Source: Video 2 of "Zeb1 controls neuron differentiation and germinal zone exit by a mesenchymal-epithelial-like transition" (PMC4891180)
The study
The authors purify granule neuron progenitors from the cerebellum of postnatal day 7 mice, raise or lower Zeb1, and test what this does to their differentiation, shape and migration, in dissociated culture and in cerebellar slices.

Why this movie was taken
It shows cells made to overexpress Zeb1 by nucleofection of an expression vector, in dissociated culture; Video 1 is the companion movie of a cell without added Zeb1. Green is Centrin2-Venus, which marks the centrosome (a small bright spot) and also fills the cytoplasm. Red is RFP-UTRCH ABD, an actin-binding domain that labels f-actin. Single panel, spinning disk confocal. The printed clock (hours:minutes:seconds) runs from 00:00:58 to 02:33:33 over 62 frames, so about 2.5 min per frame (worked out from the clock). Scale bar 10 µm. The time between nucleofection and filming is not stated for this movie.

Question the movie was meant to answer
How do Zeb1-overexpressing cells move and change shape, and where are their f-actin and centrosome as they do so?

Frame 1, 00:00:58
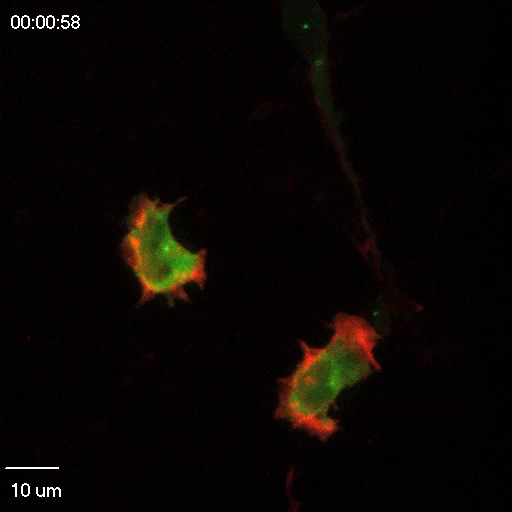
The cells are mouse cerebellar granule neuron progenitors or their young descendants. In the cerebellum, progenitors divide in the outer layer, then exit the cycle, grow thin neurites and migrate inward. In migrating granule neurons, f-actin, myosin II and then the centrosome move into the proximal leading process before the nucleus follows [PMC4289176]. Zeb1, best known for driving epithelial-mesenchymal transition, is overexpressed here to test whether it holds cells in an unpolarised, progenitor-like state.

The two strongly labelled cells are flat and spread, about 22 and 27 µm long, with no neurite. UTRCH, reporting f-actin, is concentrated in ruffled lamellae and short spikes around much of their edge, which suggests Arp2/3-type branched networks and bundled filaments pushing on the membrane. Each cell has a smooth, concave, actin-poor side, so actin is broadly but unevenly distributed. The brightest Centrin2 spot, probably the centrosome, lies between the darker nuclear area and this concave side, away from most of the actin. Whether that side is the rear needs movement to show.

A dim neighbour has a spindle-shaped soma and a thin process over 40 µm long, the more neuron-like form. It has Centrin2 spots in the soma and at the process base. Its weak reporters may mean less vector uptake, but Zeb1 itself is not visible. Near the end of its process, against one spread cell, another faint Centrin2 spot lies in dim cytoplasm and probably marks a further cell.

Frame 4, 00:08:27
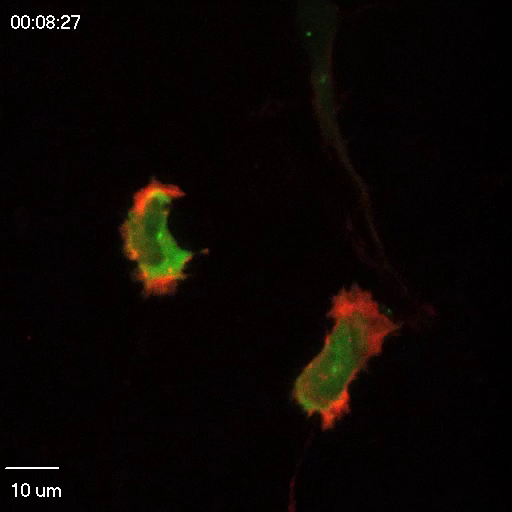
Both spread cells are remodelling their cortical f-actin and shifting a few micrometres, without making a neurite. The cell beside the process loses the spikes on its formerly actin-rich flank, while UTRCH-rich ruffles push its far end outward by about 4-5 µm and spread along the side that was concave and actin-poor. That side was therefore not a fixed rear. Local actin assembly, perhaps driven by Rac, is probably being redirected within minutes. Its Centrin2 spot shifts only about 2 µm and stays central, behind the ruffles.

The crescent-shaped cell keeps its bare concavity but concentrates f-actin at its two ends. One corner retracts, leaving a thin thread whose tip stays where the corner was, probably a retraction fibre held by a lasting adhesion.

In the dim neighbour, swollen cytoplasm and the Centrin2 spot at the process base advance along the process, the spot by about 3 µm and farther than the one in the soma. This fits the centrosome-first migration described in granule neurons.

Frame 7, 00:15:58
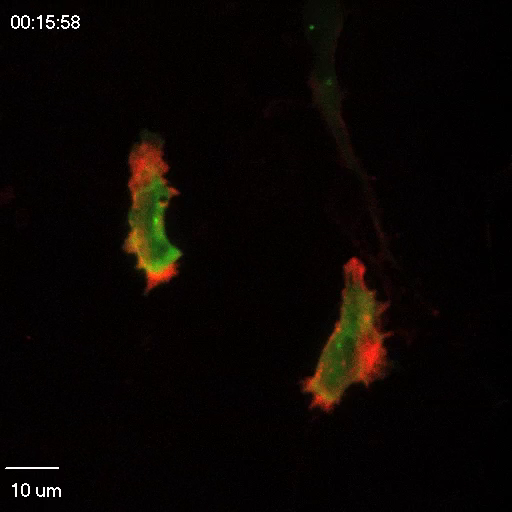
Both spread cells are elongating behind actin-driven protrusions, but other parts of their edges stay active. In the crescent-shaped cell, one end advances steadily by about 9 µm while the opposite end barely moves, so the cell stretches rather than translocates. UTRCH fills this broad lamella, consistent with branched actin pushing the membrane, and the brightest Centrin2 spot follows by about 3 µm, still well behind it. The retraction fibre disappears early, so its adhesion was not lasting as I suggested.

The cell beside the process redistributes its broad f-actin fan along one flank, while its far end narrows into an actin-tipped finger about 5 µm farther out. It is too short and new to call a neurite. The opposite end retracts about 3 µm and the Centrin2 spot advances 4-5 µm, suggesting partial body movement.

In the dim neighbour, cytoplasm widens into the process base, but its leading Centrin2 spot moves only about 1 µm, mostly sideways: the earlier centrosomal advance has slowed.

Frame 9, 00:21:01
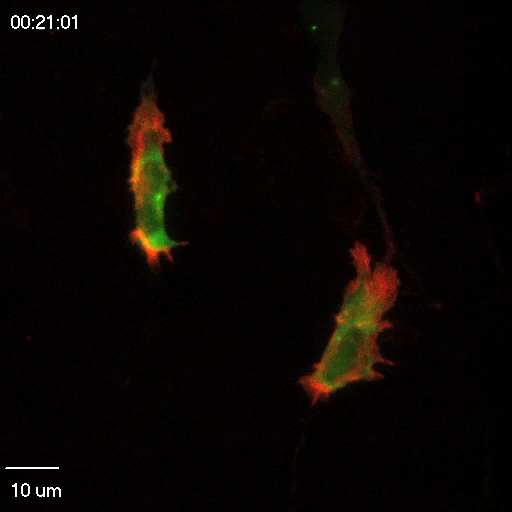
The crescent-shaped cell has moved from stretching to translocating. Its narrowing front tip advances about 13 µm, the brightest Centrin2 spot follows by about 4 µm, and the formerly anchored rear retracts about 5 µm, with the spot and rear faster in the second half. UTRCH stays dense behind the dim tip and along one flank. It also caps the rear, where spikes remain, perhaps reflecting myosin-driven contraction against lasting adhesions. The centrosome therefore advances well behind the f-actin-rich front. Venus is weaker over an elongated oval, probably the nucleus, and the spot lies beside the middle of that oval rather than ahead of it, unlike the centrosome-first order described in migrating granule neurons.

The other spread cell dismantles its flank fan, leaving spikes, and builds a new UTRCH-rich lobe beside its finger, near the neighbour's process. Its centrosome advances only about 1-2 µm, so this is mostly redirected protrusion. A transverse f-actin band now lies just ahead of the darker, probably nuclear, area.

The dim neighbour's process base widens slightly, but its Centrin2 spots do not advance along the process, so the pause continues.

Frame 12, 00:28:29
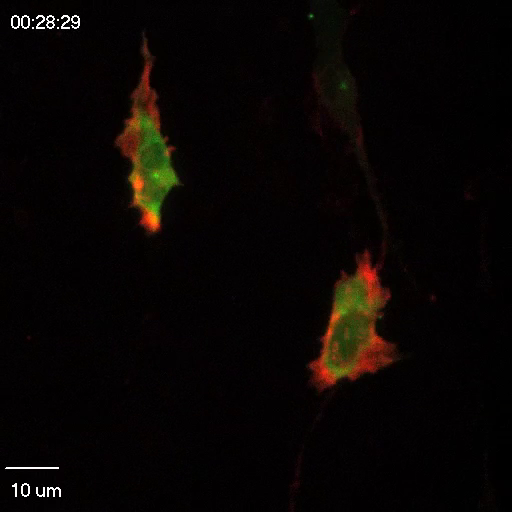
The crescent-shaped cell keeps translocating in uneven steps, its parts moving out of phase. Its dim tip first withdraws about 3 µm, then regrows to end about 5 µm ahead, and UTRCH-rich f-actin fills the narrow front behind it. The Centrin2 spot advances about 4 µm, mostly early, while the front is withdrawing, so it does not simply follow tip extension. It stays beside the middle of the probable nucleus, so the two advance together. The rear loses its spikes and draws in about 6 µm to an actin-rich knob, perhaps through adhesion release and actomyosin contraction. A new flank ruffle shows protrusion is still not confined to the front.

The other spread cell draws its body toward a shrinking front: finger and lobe merge and shorten, while the Centrin2 spot advances about 5 µm, staying at the front margin of its dark, probably nuclear, oval, and the rear follows by 2-3 µm. A new f-actin lamella spreads beside the rear, so the cell still protrudes elsewhere. Small UTRCH-lined rings appear in its body, possibly macropinosomes or dorsal actin structures.

In the dim neighbour, the soma spot moves back about 2 µm, widening the gap to roughly 14 µm. The two spots may therefore belong to overlapping cells, which weakens my centrosome-first reading.

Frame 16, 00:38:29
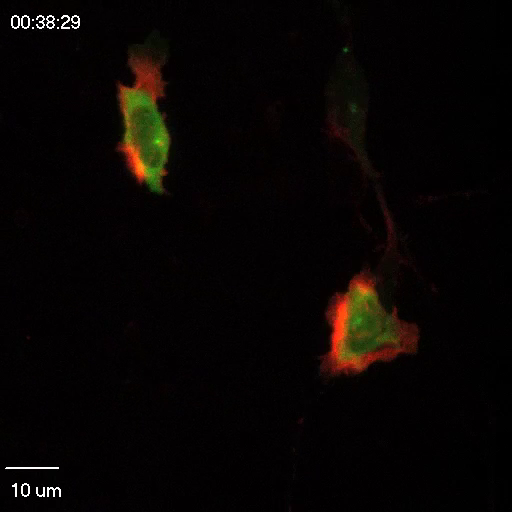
The crescent-shaped cell now brings its body up to its front. Its tip withdraws about 3 µm, then returns only to its earlier reach while spreading into a broad UTRCH-rich lamella. Meanwhile the Centrin2 spot advances about 6 µm, mostly before the tip regrows, and the rear about 7 µm. The rear actin knob disperses, leaving a thick band along the rear flank, so contraction there may help drive the body forward. The centrosome remains well behind the front, beside the middle of the probable nucleus.

The other spread cell compacts by about 6-7 µm in length, mainly through abrupt collapse of its front in the last step. F-actin thickens on one flank and fans out near the rear, but thins beside a dim swelling at the end of the neighbour's process, perhaps the body of a further cell. Contact may locally suppress protrusion. The Centrin2 spot shifts about 3 µm, mostly sideways, from the front margin of the dark oval to a more central place over it.

The dim neighbour resumes migration: both spots move process-ward together late on, the trailing one about twice as far. This favours one cell over my overlapping-cells suggestion, without excluding it.

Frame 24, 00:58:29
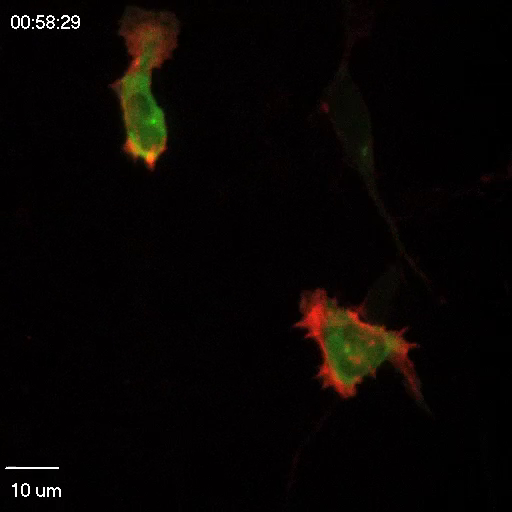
The crescent-shaped cell moves its body forward, slips back, then moves it forward again. While its front first stalls, the Centrin2 spot advances about 4 µm and the rear 3-4 µm by 00:43:29. Both then drift back about 2 µm as UTRCH gathers at the rear and the front draws in. A UTRCH-rich lamella next pushes out about 6 µm, mostly after 00:51, stretching a narrow neck, and cytoplasm enters the neck as the spot and rear jump forward 2-3 µm in the last step. This is stroke-like movement, but with slippage, probably from poorly balanced adhesion and contraction. The spot stays beside the middle of a notched, probably nuclear, dark area and never enters the neck.

The other spread cell moves its body and Centrin2 spot about 6 µm away from the neighbour's process. Internal f-actin puncta appear and persist, possibly endocytic or adhesive structures. One corner lamella narrows into a tapered extension of about 13 µm, while spikes and a lobe elsewhere keep the cell multipolar.

The swelling beside it shows its own Centrin2 spot, so it is probably another dim cell.

The dim neighbour's leading Centrin2 spot advances steadily about 8 µm, roughly twice as far as its soma, supporting centrosome-first migration. Its trailing spot runs about 8 µm forward into the soma by 00:43:29, then disappears, leaving its identity unresolved.

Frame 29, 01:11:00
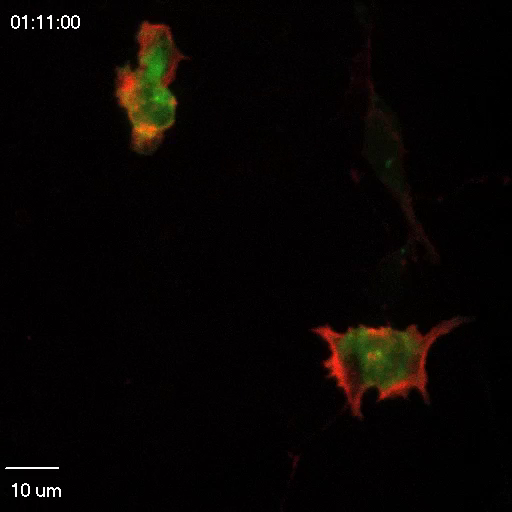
The crescent-shaped cell completes its body stroke, then loses its single front. Its Centrin2 spot advances about 4 µm, mostly before 01:03:30, and shifts from beside the middle of the darker, probably nuclear, oval to beside its front third, at the base of the neck. The centrosome thus moves forward relative to the nucleus, a partial centrosome-first step, but does not get clear of it or enter the front. After 01:03:30 the front withdraws about 3 µm as UTRCH-rich lamellae form on both flanks; the rear then broadens into a lobe, suggesting weakly confined protrusive activity.

The other spread cell shifts sideways, its centrosome moving about 6 µm but staying central. It draws into a concave-sided, multi-cornered form edged with f-actin, probably cortical tension between adhesive corners. Its tapered extension shrinks to a spike as another about 10 µm long grows elsewhere, so the first was not a stable neurite.

In the dim neighbour, the soma catches up, advancing roughly 8 µm against the Centrin2 spot's 5 µm, while the process shortens and thickens. This supports two-stroke migration. The adjacent dim cell's spot now persists, strengthening its identity as a separate cell.

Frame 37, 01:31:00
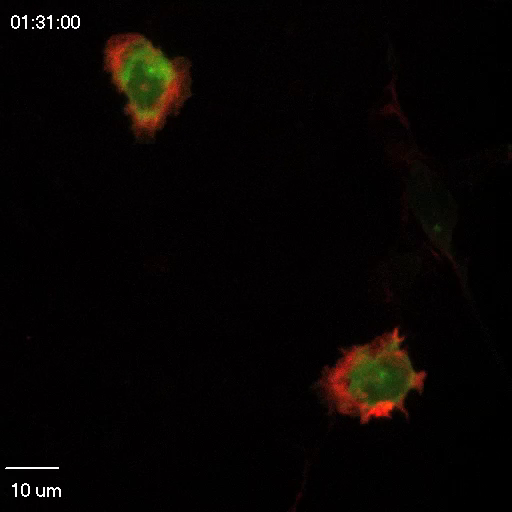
The crescent-shaped cell regains a front and then pulls its body into it, so its loss of polarity around 01:11 was temporary. The UTRCH-rich lamella pushes out at least 3-4 µm, running past the edge of the field by 01:21, and withdraws at least 6 µm after 01:23:30. The Centrin2 spot first slips back about 1 µm, then advances 6-7 µm after 01:16. The neck disappears as the darker, probably nuclear, oval moves into it with the spot beside its front quarter. The centrosome thus lies forward of the nuclear centre but not clear of the nucleus, and well behind the actin edge. The cell ends compact, with lamellae on both flanks and at the rear.

The other spread cell abruptly loses its roughly 10 µm extension between 01:13:30 and 01:18:30, so again no neurite stabilises. It rounds up, then spreads back into a broad f-actin fan on one flank, its centrosome remaining central.

The dim neighbour travels about 15 µm in uneven steps, soma and Centrin2 spot together, with the spot in the leading half and thin processes before and behind. It far outpaces both spread cells, perhaps because a process channels its movement; its Zeb1 level is unknown.

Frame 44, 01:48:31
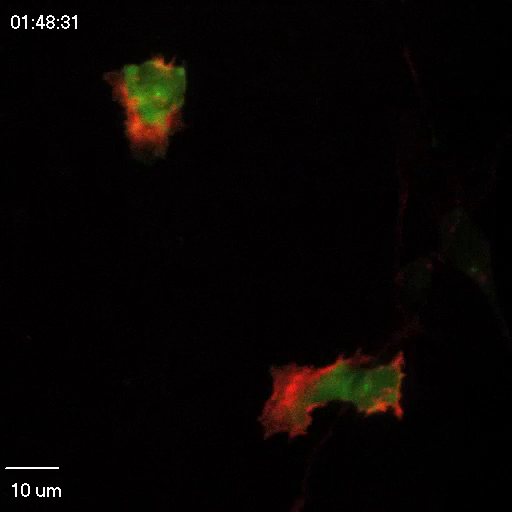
Both spread cells now change polarity, the crescent-shaped one by reversing, with f-actin leading the change. Before its centrosome moves, UTRCH has already shifted from the old front to the other flank and the old rear, where a lamella stands. The Centrin2 spot then shifts 4-5 µm rearward, mostly between 01:36 and 01:43:31, crossing from the front third of the probable nucleus to beyond its middle, so it is not simply carried with the nucleus. Meanwhile the former front withdraws steadily by about 4 µm, and the lamella at the old rear edges out about 1 µm, then another 2-3 µm after 01:43:31. The axis is therefore labile. Lost front adhesion plus actomyosin contraction could pull the body back, while Arp2/3-driven assembly builds the new front.

The other spread cell turns from rounded to strongly elongated. Its flank fan becomes a broad f-actin lamella advancing about 11 µm, while the rear retracts about 4 µm. An actin-rich spike at a rear corner shortens after 01:43:31, probably releasing an adhesion. The centrosome moves about 3-4 µm forward, nearly all by 01:41, then stays in the rear third while the lamella continues. Protrusion thus outruns it, without a thin neurite.

The dim neighbour's soma and leading Centrin2 spot travel another 10 µm in steps, consistent with continued process-guided migration.

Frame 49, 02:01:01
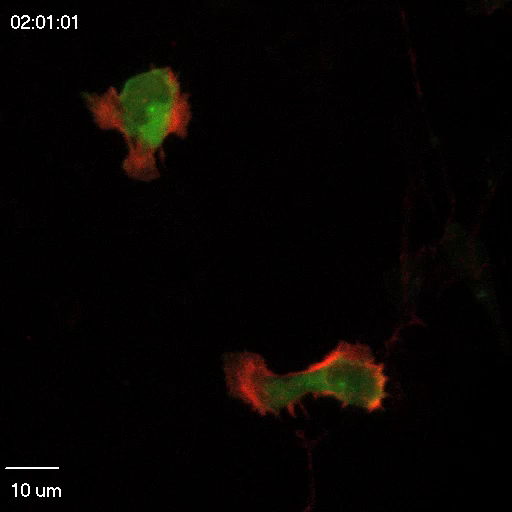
The other spread cell turns its elongation into whole-cell movement. Its UTRCH-rich front advances about 6-7 µm in steps and swings toward the opposite flank. The Centrin2 spot follows more steadily by nearly 5 µm, and the rear draws in about 3 µm. The spot lies beside the front half of the darker, probably nuclear, oval, still over 20 µm behind the leading edge. F-actin lines the narrow waist and rear, where actomyosin tension may help pull the body forward. A flank lamella beside the nucleus shows polarity is still incomplete.

The crescent-shaped cell keeps its reversed axis only partly. By 01:53:31 its new front and Centrin2 spot have each moved about 2-4 µm; the spot lies beside the leading third of the probable nucleus, with bright cytoplasm ahead of it. Then both stall while a side lobe extends about 5 µm, leaving three f-actin-rich lamellae around a rounded body. Competing protrusions probably stop its progress.

The dim neighbour's leading Centrin2 spot advances about 5 µm and the trailing end of its soma about 4 µm, so the whole cell keeps moving. The adjacent dim cell now reaches a thin f-actin-rich process toward the elongated cell's rear.

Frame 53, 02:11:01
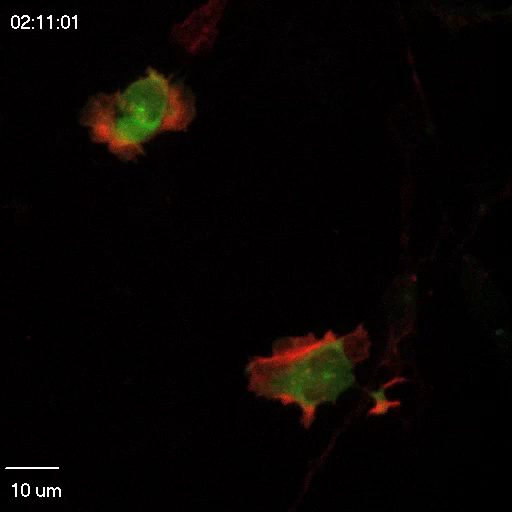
The elongated spread cell loses its polarised advance and tears away from its own rear. Its UTRCH-rich front withdraws steadily by about 4-5 µm. Between 02:03:31 and 02:06:02 the body pulls in by about 4 µm, narrowing to a neck beside an f-actin-rich lobe that stays in place. By 02:08:32 this lobe is an almost separate fragment, perhaps still tethered by a thread. It then extends arms, so its actin remains active. The adjacent dim cell's f-actin-rich process reaches the cleft between body and lobe just as the neck forms, then runs between them. Actomyosin tension probably pulled the body against a held rear, but whether substrate adhesion or this contact held or parted it is unclear. This is not division, since nucleus and centrosome stay with the body. The Centrin2 spot moves about 3 µm toward the withdrawing front, while f-actin thickens along one flank, with lamellae beyond it.

The crescent-shaped cell abandons its reversed axis: the lamella that had led it shrinks to a spike and withdraws about 4 µm, mostly after 02:06, while the lamellae on its two sides persist and broaden. A hand-shaped, UTRCH-rich end, almost without Venus, advances toward it on a narrowing stalk. It resembles a growth cone, its cell body out of view.

The dim neighbour's leading Centrin2 spot advances about 8 µm and its soma follows, so its migration continues.

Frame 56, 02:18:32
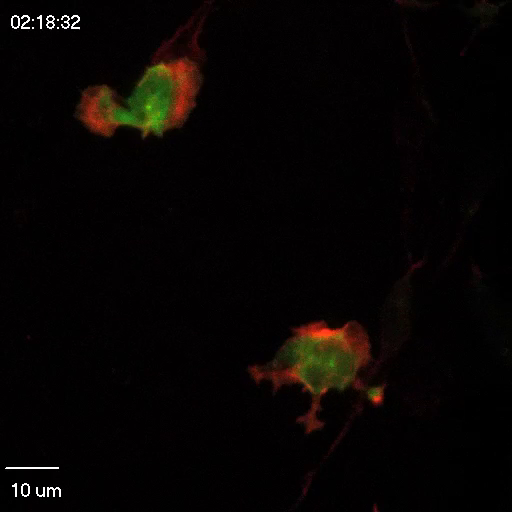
The elongated spread cell completes its collapse into a compact, multipolar form. After 02:13:32 its broad front pulls in by about 5 µm, but one actin-rich corner stays put and becomes a thin arm. Another arm becomes a roughly 7 µm stalk with a spread, UTRCH-rich tip, mainly because the body withdraws from it. These arms are therefore probably held by adhesions, not growing as neurites. The Centrin2 spot shifts about 2 µm with the body and stays central. The rear fragment loses its arms and rounds up about 2 µm closer to the body, perhaps by contracting along a tether.

The crescent-shaped cell goes from three lamellae to two opposing ones. Its body moves toward the approaching process, its Centrin2 spot by 1-2 µm, drawing out a cytoplasmic neck by 02:18:32. The process meets the cell's edge, and its broad end thins into f-actin threads that stay in contact. This resembles contact-induced collapse of a growth cone, yet the crescent-shaped cell's own lamella broadens there.

The dim neighbour's Centrin2 spot nears the edge of the field and becomes too faint to track reliably.

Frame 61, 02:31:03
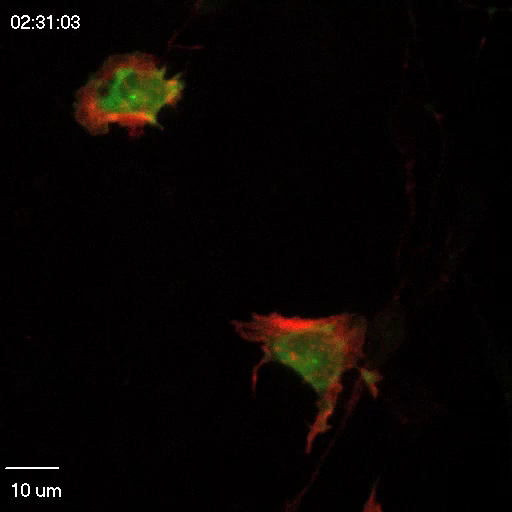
The crescent-shaped cell resolves its tug-of-war by moving away from the process that touched it. Its lamella on the contact side shrinks to spikes, probably retraction fibres, and the neck fills with cytoplasm by 02:23:33. Only after that does the Centrin2 spot move about 3 µm toward the opposite UTRCH-rich lamella, whose edge holds. The thin process keeps touching the cell until about 02:28:33 and has let go by 02:31:03. Withdrawal on both sides fits a repulsive contact, like the protrusion collapse seen when migratory neural crest cells meet [PMC4552721], better than the earlier broadening suggested. Because the partner is a process, growth-cone-like withdrawal is an alternative.

The other spread cell respreads from its compact form into a triangle. The thin stalk becomes a broad actin lobe within 2.5 min, then tapers to about 12 µm, so it was a reversible protrusion, not a stable neurite. After 02:26 a new corner extends about 6 µm, and f-actin forms a thick band along that edge, probably bearing tension between adhesive corners. The Centrin2 spot remains central. The rear fragment sends out spikes again and still appears tethered to the body by a thread.

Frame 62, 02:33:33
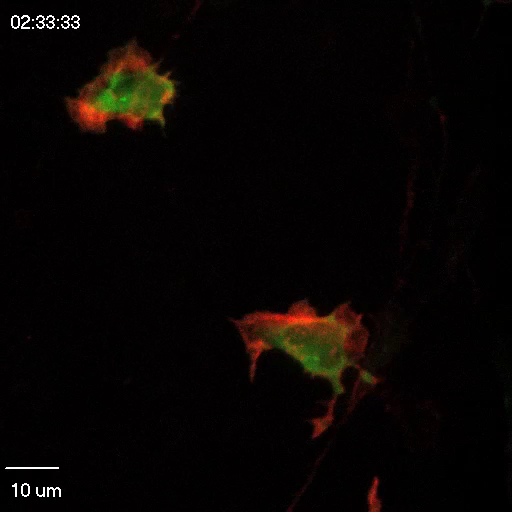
Both spread cells end the movie still trading protrusions around their edges, with no lasting neurite. In the other spread cell, cytoplasm drains from the tapered corner, leaving a thin f-actin thread to a UTRCH-rich tip that draws in about 2-3 µm. Meanwhile, rounded f-actin lobes push out 2-3 µm past the thick band and beside it, suggesting local branched assembly even along an edge I read as under tension. The Centrin2 spot barely moves, lying near the concave side, away from these lobes. The fragment loses its long spike but still seems tethered.

The crescent-shaped cell's Centrin2 spot shifts about 2 µm farther from the contact site, and its lamella splits into two corners extending about 2 µm. One points away from the withdrawing process, but the other pushes out near where it had touched, so the cell's response is not a clean turn away. The process loses its f-actin side branch and draws back about 2 µm.

Over 2.5 hours these cells moved but kept switching direction. That fits Zeb1 opposing stable neuronal polarity, though this movie alone cannot show Zeb1 is the cause.

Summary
The two strongly labelled granule neuron lineage cells move by coupling UTRCH-rich protrusion at the edge to retraction elsewhere, probably through Arp2/3-driven assembly, adhesion and actomyosin contraction. The crescent-shaped cell stretches (00:08-00:16), then translocates in strokes: a lamella extends, the Centrin2 spot and cytoplasm advance, and the rear retracts, with a slip backward between 00:43 and 00:53. Its centrosome travels nearly 30 µm net by 01:11. It loses its single front, briefly regains it by 01:21, reverses by 01:48, stalls among competing lamellae around 02:01-02:11, and withdraws from a touching process by 02:31.

The other cell keeps redirecting its protrusions, and its centrosome ends only about 6 µm from its start. It elongates and moves (01:41-02:01), tears from its held rear as an adjacent dim cell's process reaches the cleft (02:03-02:08), collapses by 02:18 and respreads. Its extensions shrink, are reabsorbed or thin into threads within minutes, so no neurite stabilises. A dim, process-bearing neighbour meanwhile migrates farther along a process, its soma and centrosome advancing in steps.

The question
The movie answers the descriptive question clearly for two cells. They are motile but change axis and shape repeatedly, with broad lamellae, spikes and temporary extensions. F-actin fills protrusions on several sides and also lines flanks, rears and necks (00:00:58, 01:11:00, 02:33:33). The centrosome stays near the cell centre, well behind the actin front (00:28:29). In the crescent-shaped cell it lies beside the middle of the probable nucleus until about 00:58 and beside its front part at 01:03-01:31, but not clear of it, and does not enter a lasting leading process. In companion Video 1, a cell without added Zeb1 instead keeps a spindle soma on a long f-actin-rich process for most of the movie. Whether Zeb1 causes the difference is only partly addressed, because Zeb1 level and cell stage are not visible here. The behaviour fits blocked neuronal polarisation, and Zeb1 is reported to repress the polarity genes Pard3 and Pard6α in these progenitors [PMC9116468].

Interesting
1. The rear fragment, apparently without nucleus or centrosome, extends arms, rounds up and sends out spikes again (02:08-02:31). Local actin machinery may be enough for protrusion. The activity is clear; its independence is uncertain because a tether remains visible. Whether the neighbouring process helped the tear is also open. Laser severing of isolated and touching cells, with membrane and nuclear labels, would test both.

2. During the crescent-shaped cell's reversal, f-actin shifts toward the old rear by 01:36, the Centrin2 spot follows past the middle of the probable nucleus (01:36-01:43), and the lamella there makes most of its push last. Actin may therefore set the new axis and the centrosome respond to it. The order is fairly clear in one event. Faster three-dimensional imaging, local actin photoactivation, centrosome ablation and myosin II inhibition would test it.

3. After contact, the crescent-shaped cell's touching lamella and a growth-cone-like process both withdraw (02:18-02:33). This could be contact inhibition of locomotion, which neural crest cells acquire at EMT [PMC4552721], or growth-cone retraction. Confidence is low, from one encounter in which the cell later protruded near the same side. Many collisions, scored with normal and raised Zeb1 and with cadherin or Eph signalling blocked, would test it.

